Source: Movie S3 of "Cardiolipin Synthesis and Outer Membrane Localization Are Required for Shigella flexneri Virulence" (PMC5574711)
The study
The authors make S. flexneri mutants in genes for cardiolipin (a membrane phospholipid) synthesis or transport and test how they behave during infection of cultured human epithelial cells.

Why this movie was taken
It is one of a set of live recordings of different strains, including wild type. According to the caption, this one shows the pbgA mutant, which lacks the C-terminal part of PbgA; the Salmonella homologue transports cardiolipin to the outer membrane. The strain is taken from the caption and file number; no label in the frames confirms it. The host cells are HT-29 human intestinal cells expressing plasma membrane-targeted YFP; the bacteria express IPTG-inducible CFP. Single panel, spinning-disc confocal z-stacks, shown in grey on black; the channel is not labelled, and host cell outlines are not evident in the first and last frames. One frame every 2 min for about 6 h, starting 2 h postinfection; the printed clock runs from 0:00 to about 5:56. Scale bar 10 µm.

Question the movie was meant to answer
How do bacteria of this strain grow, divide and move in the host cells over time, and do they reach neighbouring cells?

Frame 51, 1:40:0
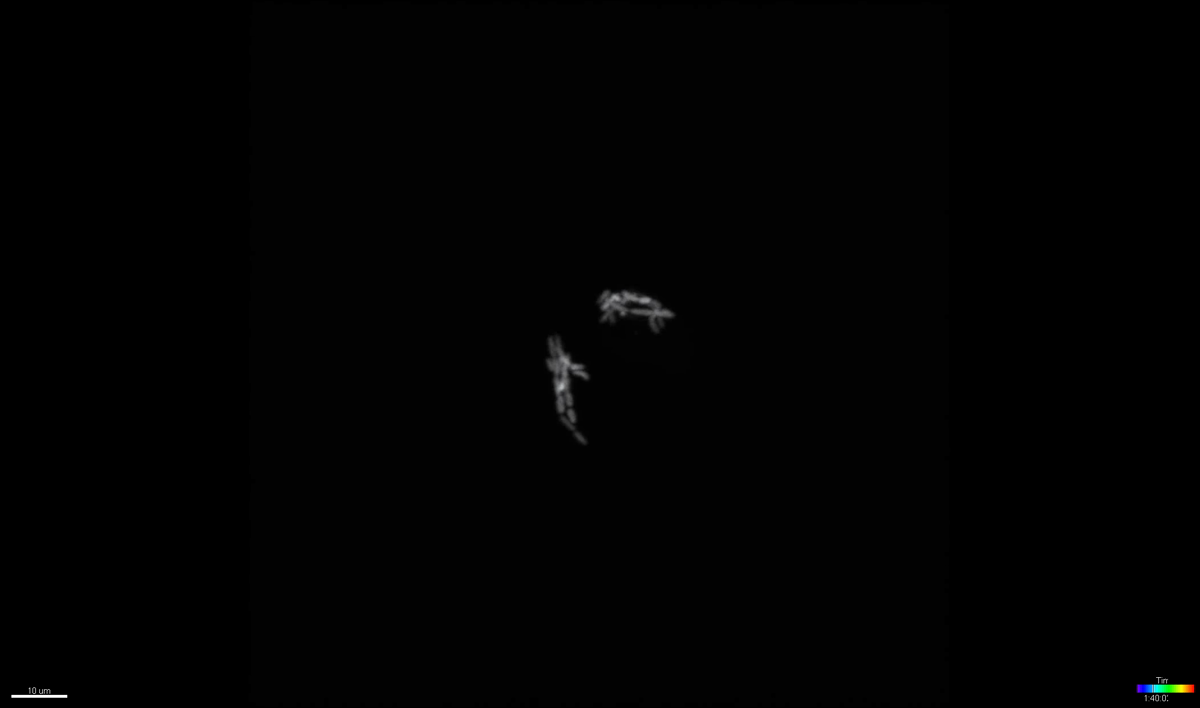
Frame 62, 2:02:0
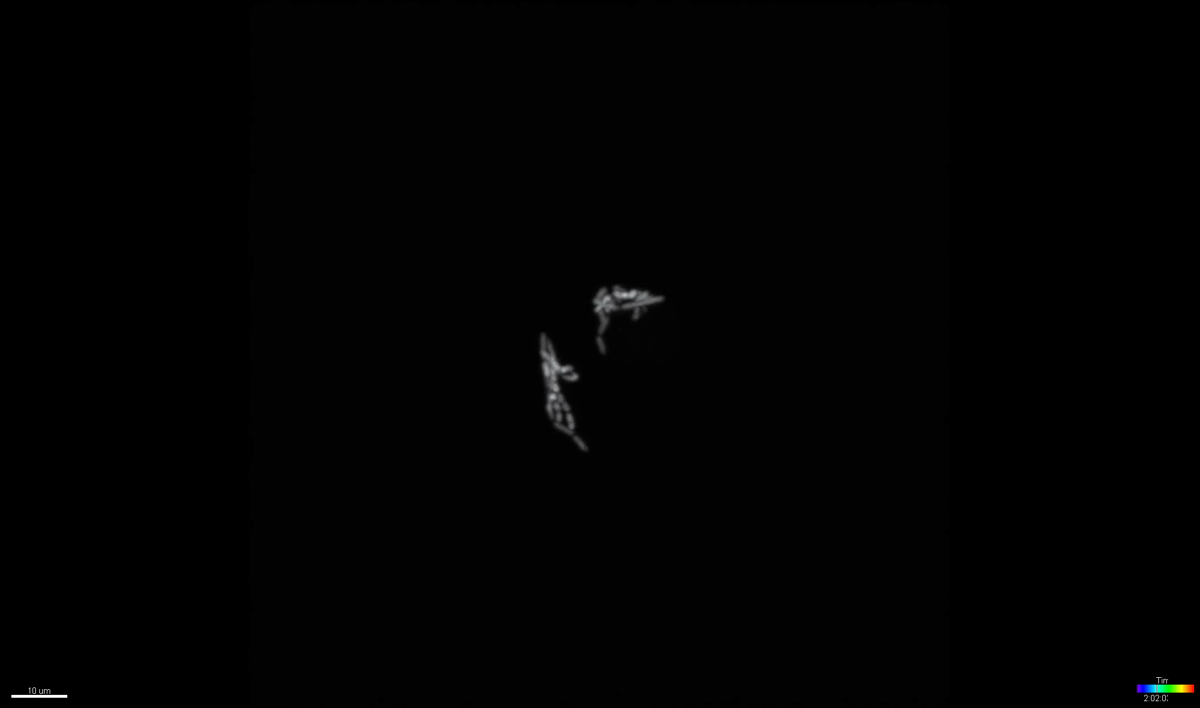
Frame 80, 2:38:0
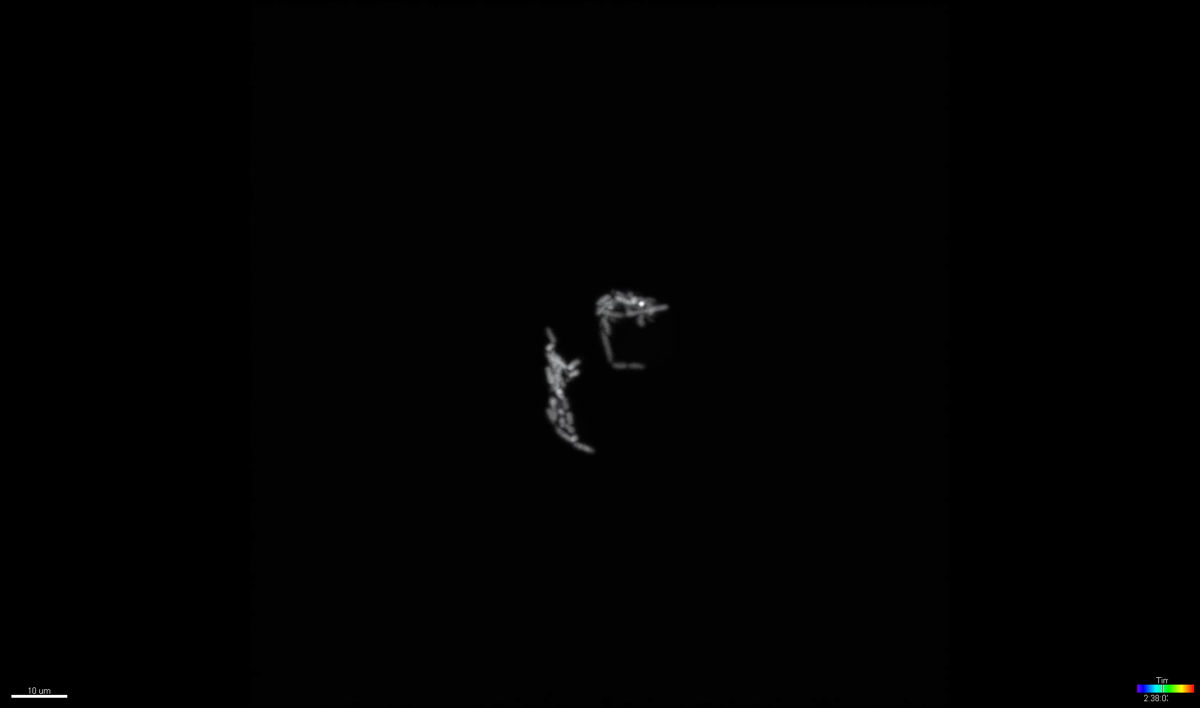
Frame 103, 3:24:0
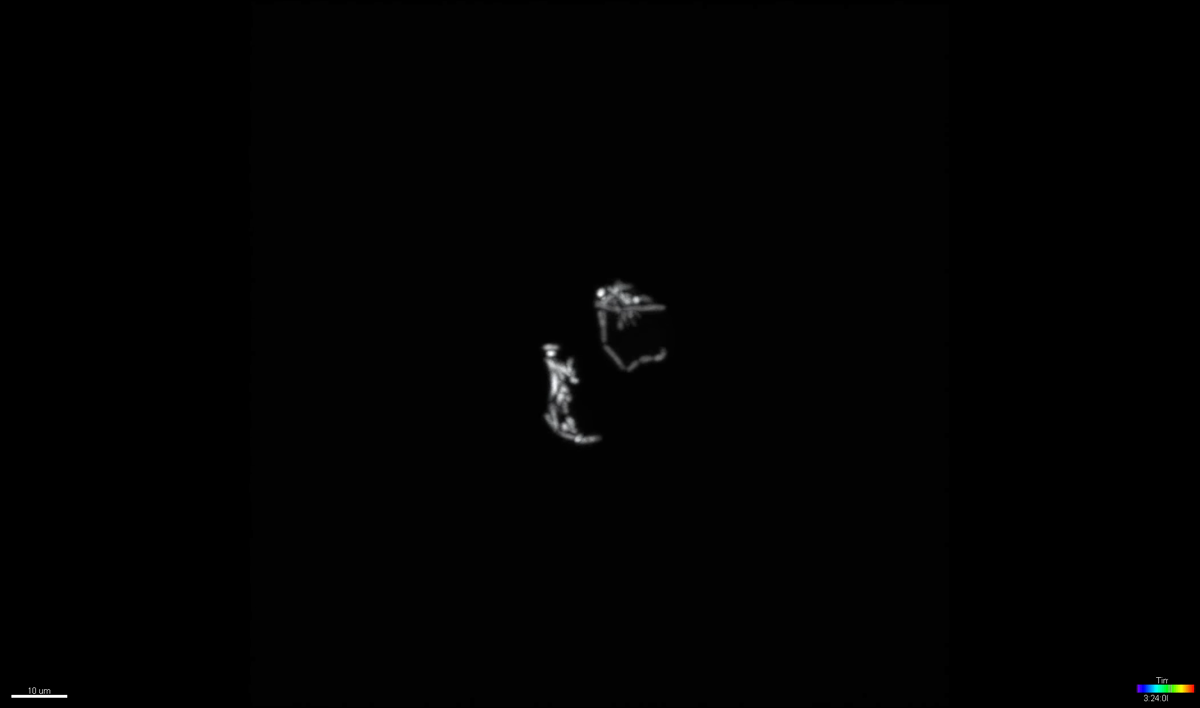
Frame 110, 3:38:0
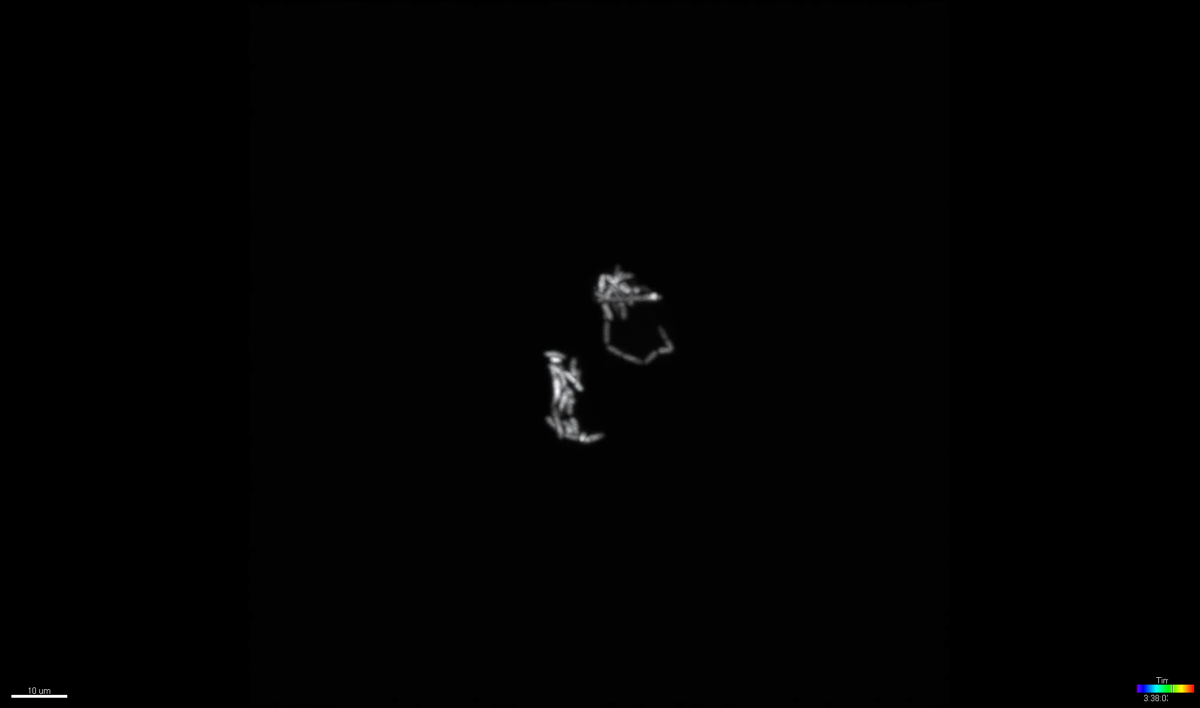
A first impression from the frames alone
Sister bacteria stay end to end as a hinged chain that buckles at its junctions and closes almost into a ring. Seen: from 1:40 a single file of rods lengthens as gaps resolve between its members. It bends almost only at the junctions between straight rods, folds into a polygon and curls back to its parent group by 4:04 without shedding a rod. Inference: rigid rods with flexible junctions that hold through about 2 h of bending suggest a lasting link (incomplete outer membrane or wall separation, or surface adhesion) as well as absent motility. Loss of PbgA function affects the outer membrane in related bacteria, so a late separation defect is plausible; the background mentions only division in general. The chain follows the limit of the faint diffuse signal, so host-edge confinement alone could also keep the rods together. The chain may act as a passive tracer of that edge.

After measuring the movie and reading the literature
Stalled Shigella grow into a hinged ring
In one infected human cell culture, the offspring of a single line of Shigella that cannot move stayed end to end for about two hours, growing into a jointed string that bent at its joints and came nearly round into a ring; whether they were tied together or simply never pulled apart was not tested.

The cause of this chain could not be tested: there is no icsA control, no second pbgA movie, no septum stain and no visible host membrane. What follows is a description of one chain, with a judgement about its likely cause.

Shigella normally rides actin tails, and that thrust carries sisters apart after division. The pbgA mutant is reported as non-motile, with little detectable surface IcsA. The question is what its offspring do when nothing moves them.

In one of two colonies, one lineage leaves the clump as a single file. It grows from about 4 to 28 µm between frames 56 and 123, doubling in about 55 min, as gaps appear between its members. One junction is followed for 126 min and does not open. Bending lies near junctions: 38% of contour points within 0.5 µm of a gap bend more than 25 degrees, against 1% beyond 1 µm (repeated readings of a few junctions). The tip turns up near the right limit of a faint halo and comes round close to its parent clump. Later kinks point inwards and one rod folds back on its neighbour with no break seen. No splices or jumps were found.

Some results speak against a neat hinge chain. Bend peaks are often 0.3-0.9 µm off the gap, the deepest gaps are at the dim distal end, the gap depth allows a small real space between rods, one vertex is probably a rod standing in depth, and closure is not shown.

A lasting link is therefore not established. Many sisters in the same clumps lie side by side, which a general separation defect would not predict. A short second file occurs in the lower colony. Wild-type pairs were seen to part within a few frames, but one wild-type file of 3-4 rods at a cell edge was still end to end at frames 122-131 and then slid side by side. I judge that not moving, in a crowded cell, is the more likely cause. The inward kinks and folded junction favour some hold between poles.

The paper reports normal growth, no filaments and no motility; chains or rings are not mentioned in the passages and figures examined. The nearest paper opened, PMC13506060, shows buckling single files of non-motile bacteria in a liquid crystal; cytosolic chaining is reported for Rickettsia (PMC12216324, abstract). What is left as new is one example in Shigella inside a host cell. I score it as a clearly seen new case of a known kind, cause undecided.

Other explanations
1. A lasting link (unfinished outer-membrane or wall separation, or sticky poles) due to loss of the PbgA C-terminal part. Probability about 0.22. For: 126 min persistence of one junction, bends near junctions, inward kinks, one rod folded back with no break seen. Against: many sisters lie side by side in the same clumps; no chaining is evident in the small broth phase image of pbgA (Fig 7A, a check, not counted); dip depth allows a small gap. Untested: no septum or membrane signal, no separation test.
2. Pole-to-pole hold by host material or crowding (actin, septins, depletion) with normal bacterial separation. Probability about 0.2. For: fits the hold without an envelope defect; a surrounding medium can hold files end to end. Against: no host marker shown, and the cytosol is not shown to be a liquid crystal.
3. Imaging artefact (splice, drift, or projection joining separate rods). Below 0.03 for the whole chain: no jumps or duplicates, continuous change through the frames viewed. Projection does affect single angles.
4. One septating filament rather than divided rods. Unlikely: the dips of new junctions deepen from about 0.9 to 0.55-0.6, and the authors report no filaments. Continuity of CFP between rods was not tested.

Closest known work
Nearest opened: PMC13506060 (passages read). Non-motile E. coli, V. cholerae and P. aeruginosa growing in a nematic liquid crystal stay end to end in single-cell-wide chains that buckle at sharp local points. Same: single file, growth, buckling, no motility. Differs: synthetic ordered medium that supplies the hold, buckling at about 200 µm, no host cell. What is left as new: one such file of Shigella inside a host cell, about 28 µm long, coming round nearly into a ring.
PMC12216324 (abstract only): Rickettsia parkeri chains in the host cytosol when host glutathione is depleted, with actin-based motility and spread blocked. Same: chaining of a cytosolic pathogen that does not move. Differs: species and cause.
PMC5856753 (abstract only): polar adhesion of E. coli and P. aeruginosa drives daughter rearrangement on surfaces. Differs: substrate adhesion, outside cells.
PMC12440217 and PMC12288456 (abstracts only): E. coli daughter-separation enzymes; a lead for a link, not PbgA.
PMC6921655, PMC7240159, PMC7157816 (abstracts only): PbgA/YejM in LPS control and outer-membrane integrity; no chaining in the part read.

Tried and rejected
The first two views had the wrong crop. Halo edges come from one low threshold in compressed video and are only a coarse guide to the host edge. The halo interior rises from 5 to 34 grey levels over frames 116-128, perhaps CFP from a lysed bacterium; not pursued. Sister contact time in the wild type, clsA and vpsC was judged by eye and not counted. The gap size from the blur model is not relied on. A search for bacterial cables in polymer solutions found nothing relevant; three searches on chaining of Shigella, including icsA and tol-pal mutants, gave no title or opening that describes it.

